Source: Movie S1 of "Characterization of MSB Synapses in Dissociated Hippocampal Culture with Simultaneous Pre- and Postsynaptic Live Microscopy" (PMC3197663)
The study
The authors grow dissociated hippocampal neurons from E18.5 rat embryos and film presynaptic boutons together with the dendritic spines they touch over many hours. They compare spines that share one bouton (a multisynaptic bouton, MSB) with spines on single synaptic boutons.

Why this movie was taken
It is the wide-field view of the live imaging system, with no drug or stimulation described. Two separately transfected sets of neurons were plated together: one carries cell-filling GFP (green), which shows the dendrites and their spines; the other carries VAMP2-DsRed (red), which labels presynaptic boutons. Single panel; each frame is a projection of a confocal z-stack (63x objective, 0.37 µm z-step). Cultures were 14 to 25 days in vitro, kept at 37°C and 5% CO2. One stack was taken every hour; the printed clock runs from 0 h to 15 h. Scale bar 10 µm. The paper does not explain the yellow colour of the thick dendrites.

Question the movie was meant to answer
Can labelled boutons, dendritic spines and their contacts be followed over many hours in this culture, and what, if anything, changes in them?

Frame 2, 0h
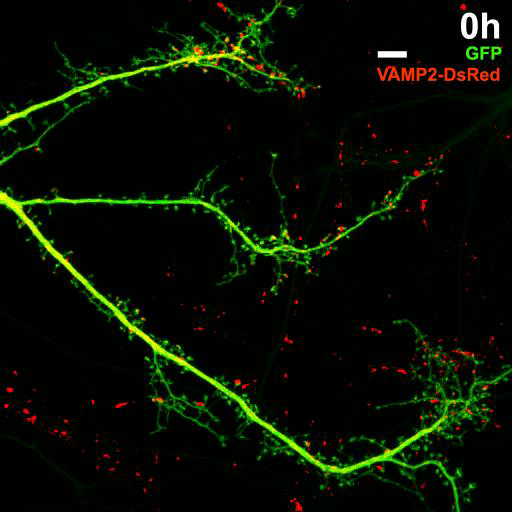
Excitatory synapses in this culture join axonal boutons to spines, the small dendritic protrusions that receive glutamate. Because the two markers were transfected into separate sets of neurons, cell-filling GFP outlines the receiving cells, while VAMP2-DsRed, a vesicle SNARE protein needed for transmitter release, marks vesicle clusters in other neurons' axons. Hourly stacks will test whether individual spines and boutons persist, move, appear or vanish, and whether their contacts last.

At 0 h the dendrites look healthy: their shafts are continuous and unbeaded, and bear many short spines, some with distinct heads. Several also send out fine, branched side processes, densest near the far ends of the upper and lower dendrites. VAMP2 puncta gather among the upper tuft and along the distal middle dendrite, where labelled axons probably make contacts, whereas the straight proximal stretch of the middle dendrite carries spines with almost no labelled partner. Those spines may well be innervated by untransfected axons. Many puncta lie away from any GFP dendrite, some in rows that suggest boutons strung along otherwise invisible axons, probably contacting unlabelled cells. Signal from both channels in the thickest shafts is probably GFP bleed-through rather than dendritic VAMP2, and overlap in a projection only suggests a synapse.

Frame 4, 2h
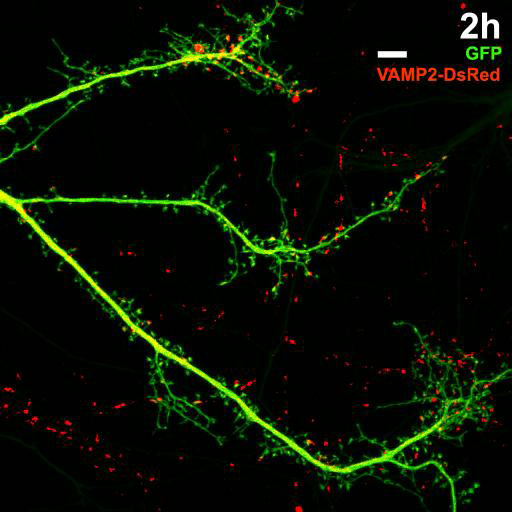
The synaptic network keeps its framework while small elements turn over within it. Dendritic shafts, major side processes and many spines are recognisable from hour to hour, with no beading or retraction, so the neurons tolerate repeated imaging so far. Fine processes are more restless: one twig near the bend of the lower dendrite changes course and ends farther from the shaft by 2 h, probably through actin remodelling.

VAMP2 clusters change more than the dendrites. A large VAMP2 body lies just beyond the upper dendrite's tip at 1 h only, absent an hour before and after, while the loose VAMP2 group on the tip itself draws together into one compact cluster by 2 h. Puncta near the fork of the middle and lower dendrites become conspicuous at 1 h and remain at 2 h, and a pair appears between these dendrites only at 2 h. By contrast, the cluster on the lower dendrite's side branch persists throughout, as expected of a settled bouton. In other hippocampal cultures, axons exchange vesicle packets between boutons within minutes (PMC2908741), so newcomers may be travelling packets rather than new synapses. Hourly sampling cannot trace their routes, and focus could alter faint puncta.

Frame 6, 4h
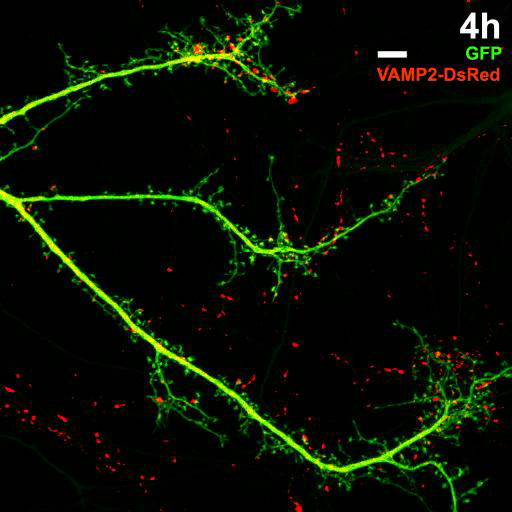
Vesicle clusters keep redistributing along labelled axons while the dendrites hold their shape, so the two sides of the network remodel at different rates. The VAMP2 pair that reached the space between the middle and lower dendrites at 2 h is gone at 3 h and still absent at 4 h, which favours a travelling packet over a new bouton. Its single neighbour stays through all three stacks, so simple loss of focus is a weaker explanation. The two clusters on the lower dendrite's side branch and the large ones in the upper tuft also persist, as anchored boutons probably would.

The dendrites show limited, local growth. A short process beside the lower dendrite's descending branch lengthens by 3 to 4 µm between 2 and 3 h and remains extended at 4 h, probably driven by actin. A side twig of the upper dendrite, hanging free at 2 h, meets the thin process beneath by 4 h, at least in projection. At that meeting point VAMP2, faint at 3 h, forms a small second cluster on the thin process at 4 h, perhaps a bouton beginning to form. The middle shaft shifts slightly sideways with its spines, which is movement rather than spine turnover.

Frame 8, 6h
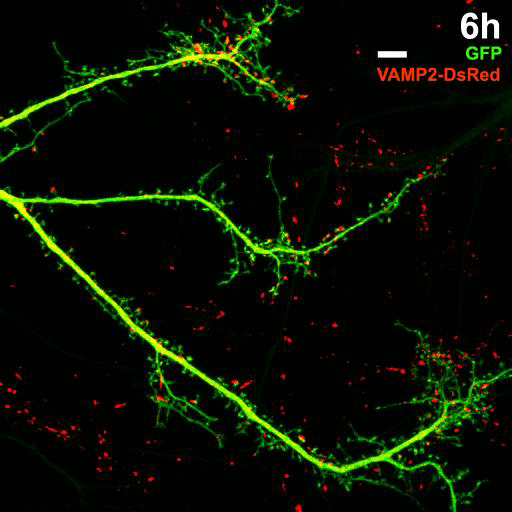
Boutons and dendrites keep their main associations while smaller elements change around them. The VAMP2 cluster beside the base of the middle dendrite, and those on the thin process beneath the upper dendrite, persist through 5 and 6 h. The large cluster at the upper dendrite's tip shifts by about 2 µm together with the tip, as adhered partners would. The upper dendrite's fork hardly moves, so drift of the whole culture does not explain this, although the local substrate could carry both.

Other vesicle pools redistribute. VAMP2 signal appears above the upper tuft at 5 h and is in separate clusters there by 6 h, while an elongated streak joins the persistent cluster on the lower dendrite's side branch only at 6 h, probably vesicles spread along an axon.

The upper dendrite also puts out a fine, filopodium-like process from its underside: faint at 5 h, it is shorter and clearer at 6 h. This may be actin-driven exploration, but it has no visible labelled partner. The shafts remain unbeaded.

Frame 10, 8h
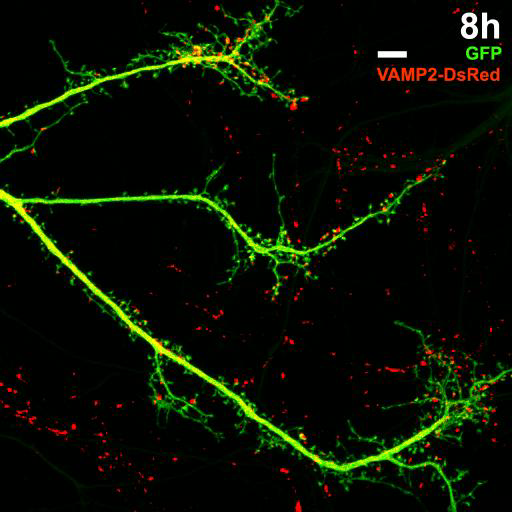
Some vesicle clusters that had held together for hours now loosen, while others stay anchored. The VAMP2 cluster beside the base of the middle dendrite dims at 7 h and is only a thin, weak streak by 8 h, so its earlier persistence did not make it permanent. Between the middle and lower dendrites, a punctum that had arrived only at 6 h is lost by 7 h, and its long-lived neighbour, still compact then, breaks into an elongated group by 8 h. Vesicles are probably spreading along the axon, although bouton loss or a slight focus change remains possible. The streak on the lower dendrite's side branch vanishes by 7 h while the cluster there remains, supporting a mobile pool passing a stable bouton.

Across the field, labelled puncta have nevertheless become more numerous, about 190 against 140 at the start. Long-lived clusters have also brightened by about a fifth, so part of the gain is probably reporter accumulating in axons rather than new boutons.

The upper dendrite's filopodium-like process shortens further, by a few micrometres since 6 h, without visibly meeting a labelled bouton, as expected of unsuccessful exploration. The clusters at the upper dendrite's tip and on the thin process beneath it persist, and the shafts remain unbeaded.

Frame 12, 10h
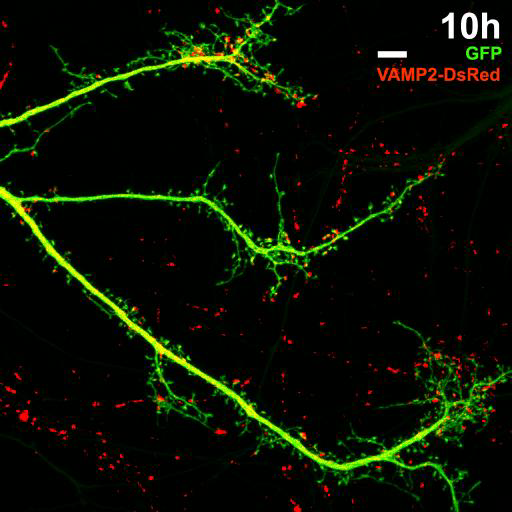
Labelled axons rebuild some vesicle clusters that seemed to be breaking up at 8 h. Beside the base of the middle dendrite, the weak VAMP2 streak becomes compact at 9 h, then divides into small puncta by 10 h. The elongated group between the middle and lower dendrites is compact again by 9 h and remains so. The earlier loosening was therefore at least partly reversible, which makes bouton loss less likely there; vesicles probably disperse and are recaptured at the same axonal site, though focus may contribute.

Other pools arrive abruptly: by 10 h a large cluster sits at the end of the lower dendrite's side branch and a streak leads toward that branch, neither evident at 9 h. Whether the newcomer is a synapse depends on whether it stays.

The upper dendrite's tip moves outward by about 2 µm over two hours with its cluster, while its fork barely moves. That favours local coupling over drift of the whole culture.

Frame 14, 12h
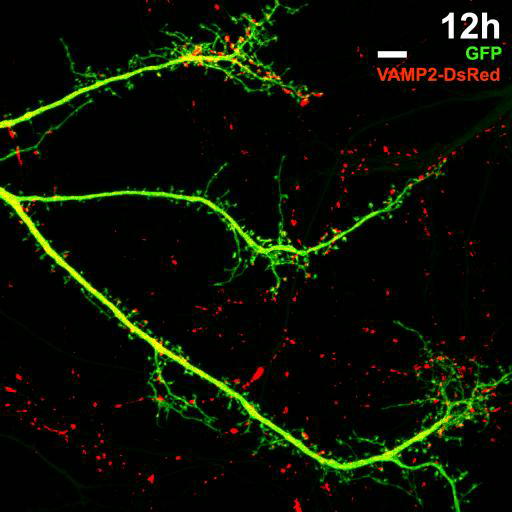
Labelled axons are moving sizeable vesicle pools over many micrometres, while a smaller set of boutons holds its place. A streak of VAMP2 lies above the proximal upper dendrite at 10 h, one lies below that shaft at 11 h, and by 12 h a second lies across the thin process beneath, while the first still sits below the shaft. This stepwise advance suggests one axon carrying vesicle packets, or a VAMP2-rich growth cone, past the dendrites, though hourly images cannot prove it is the same pool. A large body in the row of axonal puncta below the lower dendrite shows the same behaviour: seen at 10 h, it is matched at 11 h by one about 12 µm along the row, and neither remains at 12 h. Between 11 and 12 h a much larger, elongated body appears above the lower dendrite, in line with a row of small puncta; it too is probably an axonal growth cone or large transport pool, but one image gives it no direction.

The newcomer at the end of the lower dendrite's side branch survives to 12 h but shifts about 5 µm away from the branch, which weakens the case for a settled synapse. By contrast, the clusters at the upper dendrite's tip and on its thin neighbouring process keep their partners. Dendritic shafts remain intact; some fine processes merely lean.

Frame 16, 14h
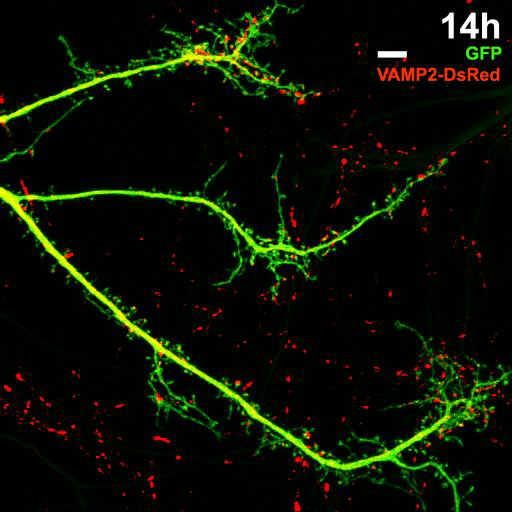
Labelled axons keep sending VAMP2 past the dendrites. The streak that crossed the thin process at 12 h seems to continue its course, lying just above the fork of the middle and lower dendrites at 13 h and across the base of the middle dendrite at 14 h. If it is one structure, its front covers about 10 µm in the first hour and about 4 µm in the second. Uninterrupted fast transport would cover this in seconds to minutes, so a growth cone is possible; growth cones of cultured hippocampal neurons do contain VAMP2 (PMC2577300). Yet further pools follow: at 13 h streaks lie above and below the proximal upper dendrite, and at 14 h a thin string of VAMP2 links that dendrite to the thin process. An axon therefore probably already spans this part of the route, and successive, pausing packets explain the pictures about as well.

The large body above the lower dendrite is gone by 13 h with most of its row, while the smaller puncta that lay beside the shaft before it came are still there. The side-branch newcomer remains at 13 h but is gone by 14 h, when an elongated body lies about 23 µm away beneath the branch, perhaps the same pool. The recovered cluster between the middle and lower dendrites splits into small puncta by 14 h. By contrast, the main cluster within the side branch and those at the upper dendrite's tip and on the thin process persist, and the shafts remain unbeaded.

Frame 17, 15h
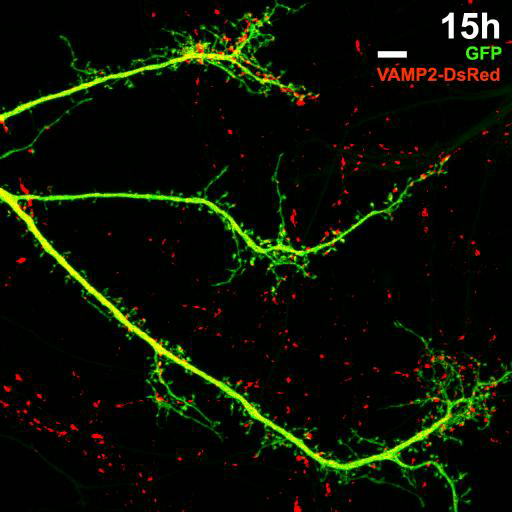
The VAMP2 structure at the base of the middle dendrite is held there but not wholly stalled. Between 14 and 15 h its upper part barely moves, while the signal on the far side of the shaft grows thicker and reaches about 4 µm farther. Vesicles are probably spreading along one axon that crosses the dendrite, but an hour or two of residence cannot show a new synapse. A streak also lies below the proximal upper dendrite again, so that route stays in use.

Other pools remain mobile. The compact cluster against the proximal lower dendrite disappears as a similar body appears roughly 17 µm away on the opposite side; one pool may have crossed the shaft, though hourly images cannot link them. The split cluster between the middle and lower dendrites fades further, and a sparse row of puncta emerges below the upper tuft.

The clusters at the upper dendrite's tip and on its thin neighbouring process, and the main one within the lower side branch, persist to the end. The shafts remain unbeaded. Labelled puncta now number about 230, against 140 at 0 h. Long-lived clusters are only about a quarter brighter, so brightening alone probably does not account for the gain, although new puncta need not be synapses. Over 15 h, then, a stable dendritic framework and a few anchored boutons coexist with continual vesicle redistribution and growing VAMP2 label; synaptic function remains untested.

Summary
Excitatory synapses here join axonal boutons, which store VAMP2-bearing vesicles, to spines on GFP-filled dendrites of other neurons. Over 15 h the dendrites kept their shafts, branching and many spines without beading, while fine processes extended, leaned or shortened. The upper dendrite's filopodium-like process, for example, appeared by 5 h and shortened through 8 h. Vesicle clusters were more changeable. A few stayed with the same dendritic sites throughout: at the upper dendrite's tip, on the thin process beneath it and within the lower dendrite's side branch. A second cluster on the thin process formed at 3–4 h and was still there at 15 h. Others came and went, including a large body near the upper tip at 1 h only and a pair between the middle and lower dendrites at 2 h only. Some clusters loosened by 8 h and regathered at 9 h, though the one between the dendrites split again at 14 h. From 10 to 15 h elongated VAMP2 pools passed the upper dendrite, and one reached and crossed the base of the middle one. Labelled puncta meanwhile rose from about 140 to 230. Long-lived clusters brightened by only about a quarter, so the rise probably mixes reporter accumulation with newly arriving vesicle pools. Anchored boutons therefore coexisted with vesicles that redistributed along axons, probably by transport and local recapture.

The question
Partly answered. Labelled boutons and dendrites can be followed for 15 h: the 0, 4, 8, 12 and 15 h frames show the same dendritic framework and the persistent tip, thin-process and side-branch clusters. Many spines can be recognised, but crowded ones cannot all be tracked individually. What changes most is the amount and distribution of VAMP2: puncta become more numerous, small clusters appear, vanish, split or re-form (1–3 h, 7–10 h and 14–15 h), and larger bodies pass through (10–15 h). Contacts are only inferred, because overlap in a projection does not prove apposition and many partners are unlabelled. This view also cannot identify MSBs, compare their spines with those on single synaptic boutons, or show transmission.

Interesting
First, the VAMP2 structure seen from 10 to 15 h advances only micrometres per hour, about 10 µm from 12 to 13 h and 4 µm in the next hour, too slowly for uninterrupted vesicle transport. It may be a growth cone, but further streaks follow the same route at 13–15 h, so successive packets pausing in one existing axon are about as likely. Confidence in either is moderate to low, since hourly frames cannot prove it is one object. Minute-scale imaging with an axonal membrane or F-actin marker would test this.

Second, the cluster between the middle and lower dendrites loosens at 8 h, is compact from 9 h, then splits at 14 h and nearly fades by 15 h. This suggests that an axonal site can release and recapture vesicles without being permanent. Confidence is moderate to low, because focus may contribute. Exchange of vesicles between boutons is known in other hippocampal cultures (PMC2908741). Photoactivatable VAMP2 beside a labelled active-zone protein such as Bassoon would show whether the same site retains its scaffold while vesicles exchange.

Third, the upper dendrite's tip and its VAMP2 cluster shift together by micrometres while the nearby fork barely moves. Adhesion may couple them, or a shared local substrate may carry both. I am confident of the shared movement but not its cause. Disrupting N-cadherin adhesion, with fiducial beads nearby, would help separate these.

